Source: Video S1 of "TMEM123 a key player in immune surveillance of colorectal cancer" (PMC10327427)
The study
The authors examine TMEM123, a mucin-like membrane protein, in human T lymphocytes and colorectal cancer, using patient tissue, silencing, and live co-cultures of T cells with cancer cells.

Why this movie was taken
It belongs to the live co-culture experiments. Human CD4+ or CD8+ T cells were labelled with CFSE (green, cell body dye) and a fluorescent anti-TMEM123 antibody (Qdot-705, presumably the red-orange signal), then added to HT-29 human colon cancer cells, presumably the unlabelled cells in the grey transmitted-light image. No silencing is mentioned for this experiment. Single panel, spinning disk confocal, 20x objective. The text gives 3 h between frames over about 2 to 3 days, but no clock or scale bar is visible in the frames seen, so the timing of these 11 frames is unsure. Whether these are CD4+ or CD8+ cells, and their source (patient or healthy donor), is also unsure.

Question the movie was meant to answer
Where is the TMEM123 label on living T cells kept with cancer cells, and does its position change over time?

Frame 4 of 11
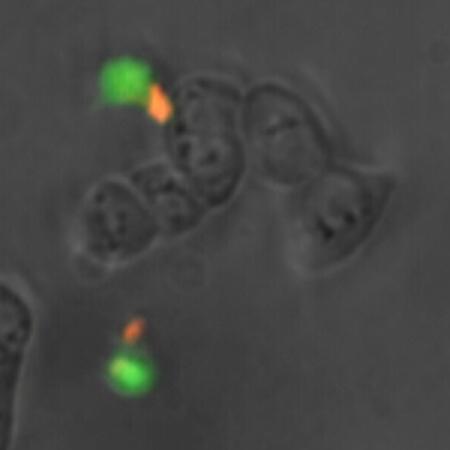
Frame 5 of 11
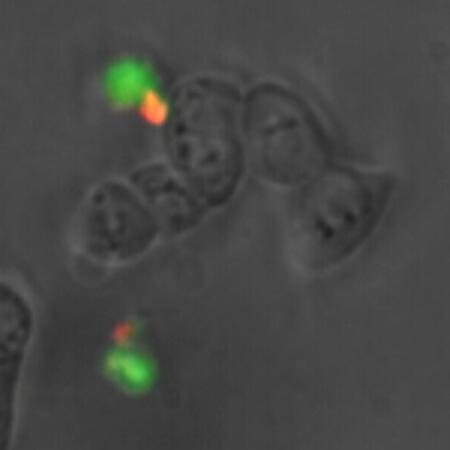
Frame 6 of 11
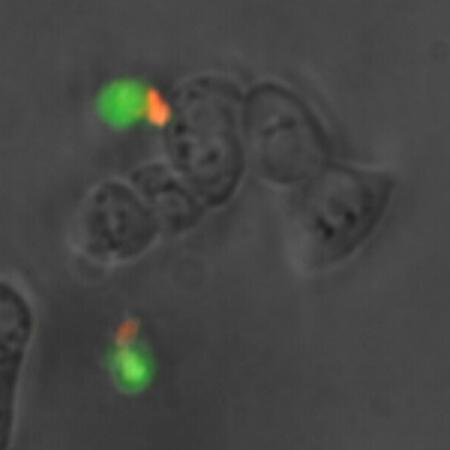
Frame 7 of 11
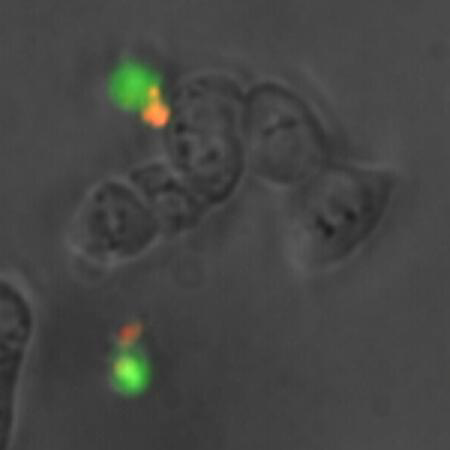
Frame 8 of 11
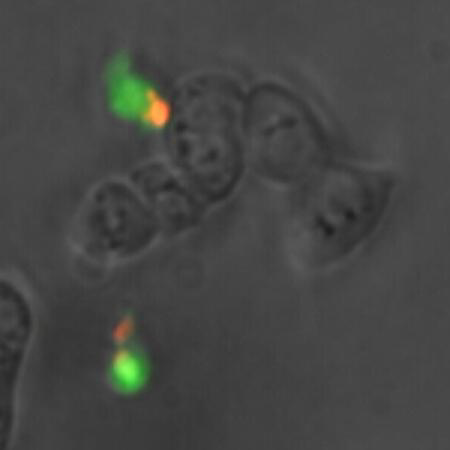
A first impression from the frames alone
The TMEM123-rich pole acts as a hinge beside the cancer cell while the T cell body swings in both directions. The frames show the body swinging one way in frame 6, back in frame 7, and again as an elongated body in frame 11, while the cap stays next to the same HT-29 cell and moves much less. In the free T cell, cap and body shift by similar amounts. Mucin-like proteins are generally thought to hinder close adhesion, and CD43 is usually cleared from synapse centres, so a mucin-rich pole that seems to hold a T cell against a tumour cell is notable. In other T cells, uropods can carry adhesion molecules such as ICAMs and contact neighbouring cells. My inference is that this is a rear-end tether and not a classical synapse. The anchor could instead be the substrate, because a tight membrane contact is not resolved.

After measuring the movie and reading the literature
T cell swings around a TMEM123-rich tail
In two T cells, one in each of two short movies, the body swings while the TMEM123-rich tail shifts much less beside a colon cancer cell, as if the cell were held by its tail; whether the cancer cell, the dish or neither does the holding was not tested.

A migrating T cell has an exploring front and a narrow tail, the uropod. Here the TMEM123 label sits on the tail. Does the tail hold the cell beside a cancer cell?

The tests that would settle this (contact imaging in depth, integrin blockade, TMEM123 silencing, many cells) cannot be run on these files. The one available comparison is only weakly favourable: the cap moves about as little in the free T cell as in the contact cell (5.0 vs 4.0 px per step; net 21 vs 17 px). The clear difference is in the body, 3.9 vs 10.3 px per step.

The motion itself is real. After drift removal, the contact cell's body jumps 22, 20 and 17 px into frames 6, 7 and 11, while the cap moves 3.5, 3.2 and 0.8 px. The stillest point on the cap-body axis lies at 0.15, near the cap, against 0.58 in the free cell. Four threshold pairs agree. But three steps carry the contrast (7 of 10 steps, p = 0.084), and the cap slides about 17 px along the cancer cell edge while barely moving across it.

The pattern appears in 2 of 2 contact cells measured, in two movies. The Video_2 cell has pivot -0.21, though its cap moves 14 px in one late step; its comparison cell (0.74) has scattered label and lies over the cancer sheet, so it is a weak control. By eye only, one CD8 cell in Video_3 often shows a red pole on the HT-29 side, and T cells also gather tail to tail, so such tail contacts are not confined to cancer cells.

Best reading: a uropod anchored at the cancer cell border (about 60% anchored at all, about 35% to the HT-29 cell itself). Adhesion is inferred. What TMEM123 does is untested, contact is unresolved at 20x, and antibody cross-linking is not excluded.

The source paper comes close: it calls the pole uropod-like and 'often localized in hotspots of T cell anchoring'. Figure 6A shows single frames; cap versus body motion is not plotted. Its 3 h interval looks unlikely for this clip.

Elsewhere, uropods of infected T cells hold other T cells for over 20 min, uropods anchor T cells in matrix and may capture leukocytes, and NK cells stay attached to targets while trying to leave. What is left as new is small: a pivot near the TMEM123 cap, measured in two T cells beside carcinoma cells.

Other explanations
1. Tail stuck to the dish or to matrix beside HT-29 (about 25%). For: contact gap unresolved; uropods can anchor to matrix; the free cell's cap moves about as little. Against: in the one cell tested, sliding follows the cancer cell edge.
2. No anchor: a passive tail, with a more active body in the contact cells (about 30%). For: the cap is similarly mobile in contact and free cells, while the body differs. Against: pivot near the cap in 2 of 2 contact cells; cap within 1.8 px SD across the edge during the swings.
3. Immune synapse with TMEM123 at its centre (about 5%). Against: elongated body, front pointing away, same pole on free cells.
4. Artefact of drift, threshold or centroid leverage (about 5%). Against: drift removed, four threshold pairs agree, the comparison cells give the other result.
Across these: antibody/Qdot cross-linking may gather the label and make the tail sticky; not excluded, no unlabelled control seen.

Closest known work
Nearest: PMC10327427 (source, opened): TMEM123 poles at anchoring hotspots on the same cells. Left as new: only the measured pivot near the cap in 2 cells.
PMC2965768 (opened): HIV-1 infected T cells make most new contacts through the uropod and hold target T cells by it for over 20 min while moving. Same: a tail rich in mucin-like CD43/PSGL-1 holds another cell. Differs: T cell targets, no TMEM123.
PMC2276041 (opened): review; uropod rich in CD43, CD44, ICAMs and beta1 integrins, 'stabilizing and anchoring function', may capture leukocytes. Differs: matrix and leukocytes, not tumour cells.
PMC3945532 (opened): NK cells stay attached to targets while visibly seeking to leave, on average 110 min when activated. Differs: NK cells; the passages read do not name the uropod.
PMC8058417 (opened): effector T cell rear is more adhesive through VLA-4 and less through LFA-1.
Abstracts only: PMC3619129, PMC6143661.

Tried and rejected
Drift as cause: rejected, about 5 px in total and removed. Threshold choice: four pairs agree. First drift estimate for Video_2 was unstable; redone on fixed landmarks, and the result holds with no correction too. A strictly fixed cap: rejected, it slides about 17 px. 'The cap is much more stationary than in a free cell': not supported (4.0 vs 5.0 px per step). The free cell's cap is dim and fading, so its centroid is noisier, which weakens it as a control in both directions. Mucin novelty: weak, since CD43 and PSGL-1 are standard uropod proteins. A TMEM123 search returned the source, its corrigendum and papers on other topics.

